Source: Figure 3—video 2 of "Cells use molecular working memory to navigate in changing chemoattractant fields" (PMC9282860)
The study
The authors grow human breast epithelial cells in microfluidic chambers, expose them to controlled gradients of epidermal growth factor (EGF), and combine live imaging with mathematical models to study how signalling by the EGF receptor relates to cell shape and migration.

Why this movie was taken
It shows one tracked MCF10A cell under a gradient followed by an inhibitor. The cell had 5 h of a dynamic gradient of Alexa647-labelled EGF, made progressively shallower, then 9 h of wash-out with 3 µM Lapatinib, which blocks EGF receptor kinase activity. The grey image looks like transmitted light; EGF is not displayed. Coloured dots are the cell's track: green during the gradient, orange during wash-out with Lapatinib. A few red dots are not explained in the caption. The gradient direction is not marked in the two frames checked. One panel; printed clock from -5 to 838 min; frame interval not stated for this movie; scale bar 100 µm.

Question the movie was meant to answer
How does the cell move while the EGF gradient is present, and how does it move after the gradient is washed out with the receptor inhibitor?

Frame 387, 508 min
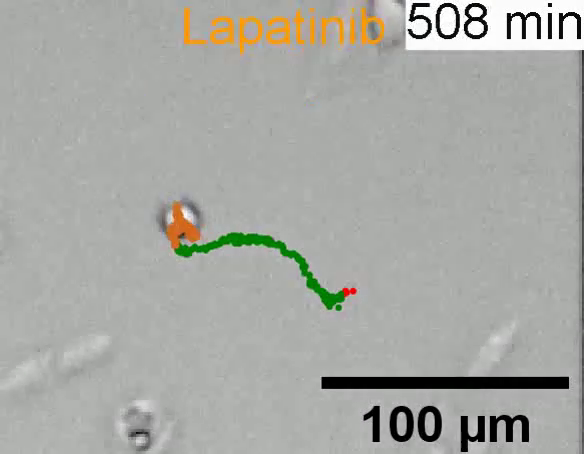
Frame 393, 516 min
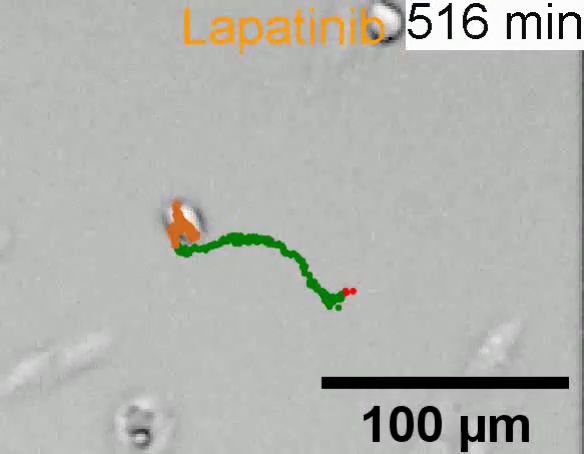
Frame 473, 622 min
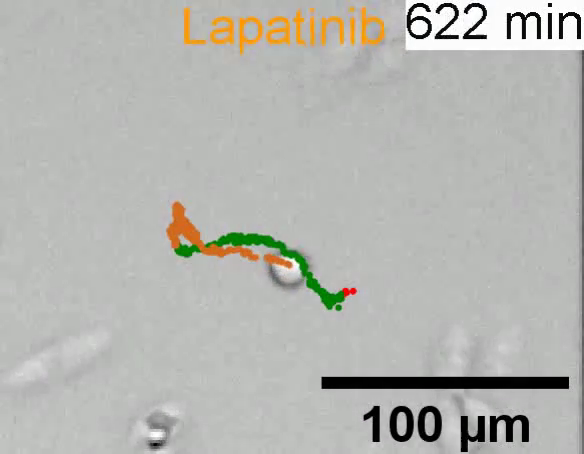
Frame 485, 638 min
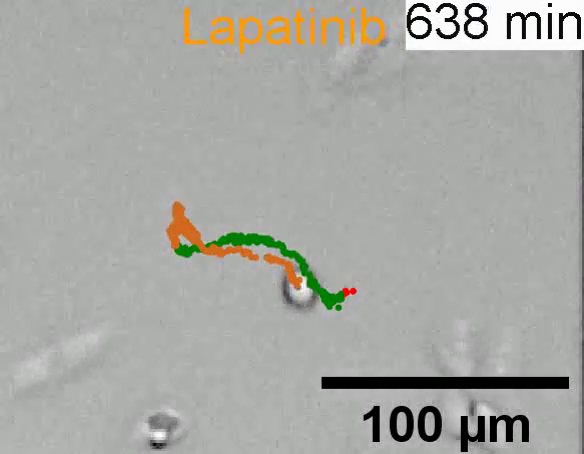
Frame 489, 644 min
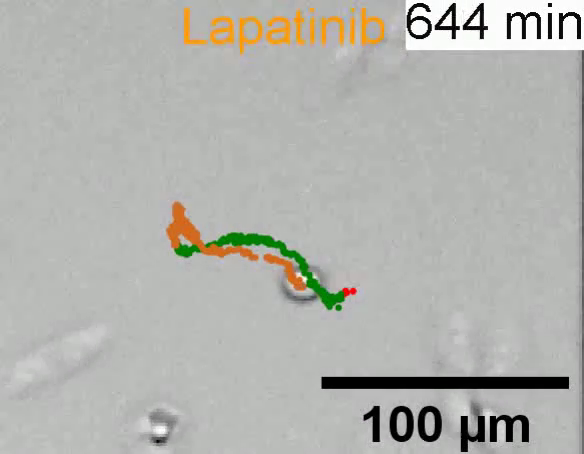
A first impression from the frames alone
Under Lapatinib the followed cell nearly retraces its own EGF-phase route in reverse. Seen: from about 553 to 644 min the wash-out track runs back beside the outward track, a few micrometres to one side, and repeats its final bend. It undoes most of the EGF-phase displacement, while the up-gradient spindle stays put. Known: some epithelial cells leave adhesive matrix footprints that later guide movement. Inference: the earlier path may act as a spatial memory in the substrate, revealed once receptor-driven direction is lost. Chance, flow or a fixed substrate groove are alternatives. The later rocking and retreats weaken the idea.

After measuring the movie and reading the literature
Drug-treated breast cell wanders back beside its path
After the growth-factor gradient was removed and its receptor blocked, one breast cell crept back about 45 µm beside the route it had come by; the return is real, but one cell cannot show whether it followed its own trail or simply happened to head home.

The test that would decide this, each cell's wash-out track against its own and other cells' outward tracks, cannot be run: only one Lapatinib movie exists. The count is one return in one cell.

The return itself is real. After wash-out with Lapatinib the cell loops for about four hours near its farthest point. From about 575 to 644 min it crawls 44 µm net back towards its start. It stays on average 4.6 µm (drawn dots) or 6.2 µm (cell body) from its EGF-phase track, mostly on one side, and rejoins it within 1 µm at about 655 min. Distance from the start falls from 70 to 11-15 µm, then rises again to 20-24 µm. Neighbouring cells move 1-3 µm and debris 7 µm meanwhile, so stage drift is not the cause. The first 30 min of the green track does contain about 11 µm of field drift.

Whether the cell read a trail is untested, and the evidence is mixed. Against a trail: once a path merely heads backwards, a match this close arises in 25-39% of rotated or mirrored copies. A straight line would have been only 2-3 µm farther away. For something beyond a plain random walk: the authors' random-walk parameters never gave a 40 µm run in 69 min in 4,000 simulations. Their persistent-walk parameters gave one in 11%, and a retrace-like one in 0.5% (units assumed). The cell itself moved far less before and after. So chance requires a burst of persistence, though the event was picked after being seen.

Other movies give no rule. Without the drug, the Figure 3 video 1 cell turns back 16 µm and never nears its EGF-phase path; the upper cell in Figure 4 video 4 doubles back 40 µm beside its own wash-out leg. Doubling back therefore does not need Lapatinib. In Figure 3G most of the twelve cells finish up-gradient of the origin, by my reading of overlapping lines. The authors read this phase as a random walk and, in the passages I read, do not discuss retracing.

Path retrieval on self-laid fibronectin and laminin is established in MDCK and other epithelial cells (PMC8257581). I rank it at about 25% here. Weak flow on a rounded cell is about 14%, since debris drifts the same way but much less. An untargeted persistent excursion remains my best explanation, at about 55%.

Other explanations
1. Matrix footprint or other substrate memory (about 25%, untested). For: parallel course, same bend, faster and straighter run, and the low simulated rate above; cells on footprints run persistently within visited ground. Against: heading-matched chance 0.25-0.39; one-sided offset instead of lying on the track; no matrix stain; in Fig 3G about 11 of 12 end points remain up-gradient of the origin (my reading of an overlapping plot).
2. Weak flow or drag on a rounded, poorly attached cell (about 14%). For: the cell is rounded for much of the return; debris drifts left in the gradient phase and right afterwards, like the cell; all references shift right by 1-7 µm; wash-out uses other inlets. Against: debris moves 7 µm, the cell over 40; another rounded cell stays put around 548-577 min; the cell later goes left again.
3. Fixed groove or uneven coating (about 5%). No line in the averaged background, not excluded.
4. Stage drift, tracking swap or overlay error (about 1%). References move 1-7 µm; independent segmentation and kymograph follow one continuous object.

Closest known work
PMC8257581 (opened), nearest: MDCK, Caco2 and a subset of RPE1 cells retrieve their path through long-lived footprints containing at least fibronectin and laminin; also analysed for MDCK in 2D. Same: epithelial cell re-covering visited ground. Different: many cells and conditioned-substrate tests there; one cell, a prior EGF gradient and receptor block here. What is left as new is only the setting (MCF10A, after chemotaxis, under Lapatinib), and the mechanism is untested.
PMC9282860 (source, opened): calls the same phase random migration.
Not opened, abstracts only: PMC3341393 (keratinocytes and other lines deposit laminin-332 in patterns); PMC8657402 (keratinocyte trails rich in laminin 332); PMC10431708 (fibroblast tracks guide cancer cells).

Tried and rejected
Stage drift as cause of the return: rejected; a common drift was found in the first 30 min instead. Flow: right direction, too small. Visible groove: none. Phase correlation on empty background: uninformative, near-zero shifts at low correlation; template matching of cells used instead. First dot extraction by new pixels was noisy and replaced. Plain random walk with the authors' parameters: does not produce a run this long. Identifying this cell in Fig 3G: not possible. Seven literature searches listed no paper, by title and opening, on retracing after EGFR inhibition or gradient removal.

